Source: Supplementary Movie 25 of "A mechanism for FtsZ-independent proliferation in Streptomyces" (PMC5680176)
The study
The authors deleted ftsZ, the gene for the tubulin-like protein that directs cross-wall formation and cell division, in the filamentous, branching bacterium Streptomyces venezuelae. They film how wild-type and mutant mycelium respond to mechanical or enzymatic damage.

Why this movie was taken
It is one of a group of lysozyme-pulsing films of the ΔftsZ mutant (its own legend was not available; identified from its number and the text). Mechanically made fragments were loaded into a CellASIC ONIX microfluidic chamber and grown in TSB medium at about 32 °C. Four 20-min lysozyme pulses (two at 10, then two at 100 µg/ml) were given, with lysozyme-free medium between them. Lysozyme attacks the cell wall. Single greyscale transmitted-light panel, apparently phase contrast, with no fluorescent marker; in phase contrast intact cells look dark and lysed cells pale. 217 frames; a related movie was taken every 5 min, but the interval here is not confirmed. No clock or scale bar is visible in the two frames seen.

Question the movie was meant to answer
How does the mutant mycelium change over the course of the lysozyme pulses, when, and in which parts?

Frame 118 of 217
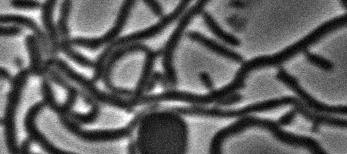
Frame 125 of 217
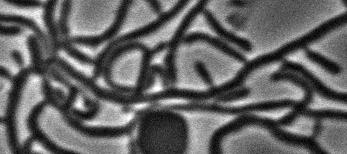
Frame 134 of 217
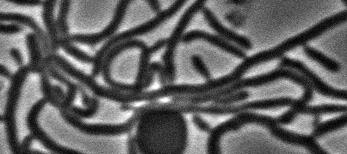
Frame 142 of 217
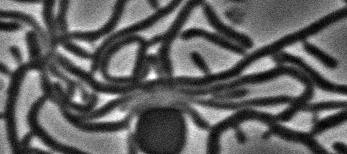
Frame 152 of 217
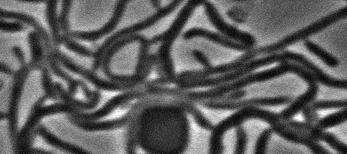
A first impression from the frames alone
Several tips of one mycelium stop almost together, long before visible lysis, while a neighbour in the same medium grows on. Tips with open space ahead stop at about frames 120-121 and stay dark for around 30 frames, whereas adjacent hyphae of apparently different origin advance roughly a hyphal width per frame. The arrest follows mycelial identity rather than position, so it looks like a shared internal state such as lowered turgor or a wall-stress response spreading through common cytoplasm. It is an early sign of damage that contrast alone would miss.

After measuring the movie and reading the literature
A whole mycelium stops growing before it lyses
In five films of a bacterial mycelium that lacks cross-walls, growth over much of a network stopped within a few frames and the hyphae stayed dark for roughly 20 to 56 frames before fading; in two of the five, other hyphae in view kept growing.

What could not be tested comes first. The movies carry no pulse clock, the crop is too small to trace every hypha, and there is no dye for membrane potential or turgor. The cause of the arrest is therefore inferred.

Streptomyces venezuelae without ftsZ should grow as a single undivided branched cell. The first reader saw several tips stop together long before the hyphae paled. That is confirmed. In the main movie 3 of 3 tracked stubs stop at frame 120. Newly dark area in the upper left falls from 124 to 0 in two frames; the upper right tails off over about five. Hyphae do not pale at that moment. Paling starts about 23-28 frames later. One tracked tip of the lower hyphae keeps going through frames 124-127. The lower-right area is not steadily active, however, being near zero at 134-139, and I did not find out why.

Arrest while dark repeats in 4 of 4 other mutant pulsing movies. Movies 22 and 26 stop almost completely, then fade about 34 and 56 frames later. Movie 23 stops at about 75-76 but keeps some residual change. Movie 21 stops in stages from 130 to 161, with hyphae still growing beside arrested ones. So a growing neighbour is seen in 2 of 5 mutant movies only. One wild-type pulsing movie shows no arrest, but only whole-field totals were measured.

Turgor loss across a shared cytoplasm is the best reading, at about 55%. Five of seven structures shorten slightly after arrest; T1 and one Movie 22 segment do not, and the changes are close to noise. Energy loss fits almost as well. A general jolt is less likely because of the neighbours, yet Movie 26 has a field-wide dip at 129 that recovers.

The core result is already in the paper. Under continuous 10 µg/ml lysozyme, in the events that did not lyse, 'the whole colony stopped growing, as if turgor was lost, but it remained phase dark'. Figs 2 and 3 and Supplementary Fig. 5 show stills. E. coli cells that leak yet stay phase dark are known too. What remains is modest: the same arrest appears in all five mutant pulsing movies opened, and its lead over fading can be measured. Whether survivors seal during this stage was not tested.

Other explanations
1. Loss of membrane potential or energy through a small leak, about 25%. For: sudden, network-wide, hyphae stay dark. Against: nothing decisive; slight shortening only. 
2. Wall-stress response or signal through shared cytoplasm that stops tip machinery, about 10%. For: synchrony. Against: most of the network never recovers; not imaged. 
3. External jolt alone (10 psi pulse, focus, medium change), about 8%. For: Movie 26 has a field-wide dip at 129 that recovers; Movies 22 and 26 stop over the whole field, where no neighbour excludes it. Against: neighbour growth in the main movie and Movie 21; contrast unchanged. 
4. Crowding, about 2%. Against: T1 and T2 have open space ahead. 
Separate question, not a cause: the growing neighbour could be a sealed part of the same network, about 15%. It entered from the right and is still dark at 179 when the upper network has faded (by eye).

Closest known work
Nearest, opened: PMC5680176 (the source). Same: whole colony stops, stays phase dark, turgor loss suggested, in the 3 of 10 events left over under continuous 10 µg/ml lysozyme. Left as new: arrest in 5 of 5 pulsing movies, its timing before fading, and hyphae in the same field that go on (2 of 5). 
PMC3869158 (opened, passages): E. coli after osmotic downshock can lose GFP yet stay phase dark; same split between leakage and phase contrast; differs in organism, trigger and single cells. 
PMC8748795 (opened, passages): S. venezuelae sepX mutant without cross-walls, reduced fitness and frequent lysis; no lysozyme or tip-arrest test in the passages read. 
PMC4909990 and PMC4990651 (not opened, search abstracts only): cross-membranes as another form of compartment.

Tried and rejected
Matching the crop into Movie 21 failed (best 0.23), so networks could not be traced more widely. Chained global registration drifted about 20 px; local registration was used. The first T1 track locked onto the base and the first T4 values before 124 cross other hyphae; T1 was redone and only T4 at 124-127 is used. Path lengths in Movie 22 were too noisy to prove shrinkage, and one of two segments showed none. Area counts cannot see tips inside bundles. Image shifts did not reveal pulse times.

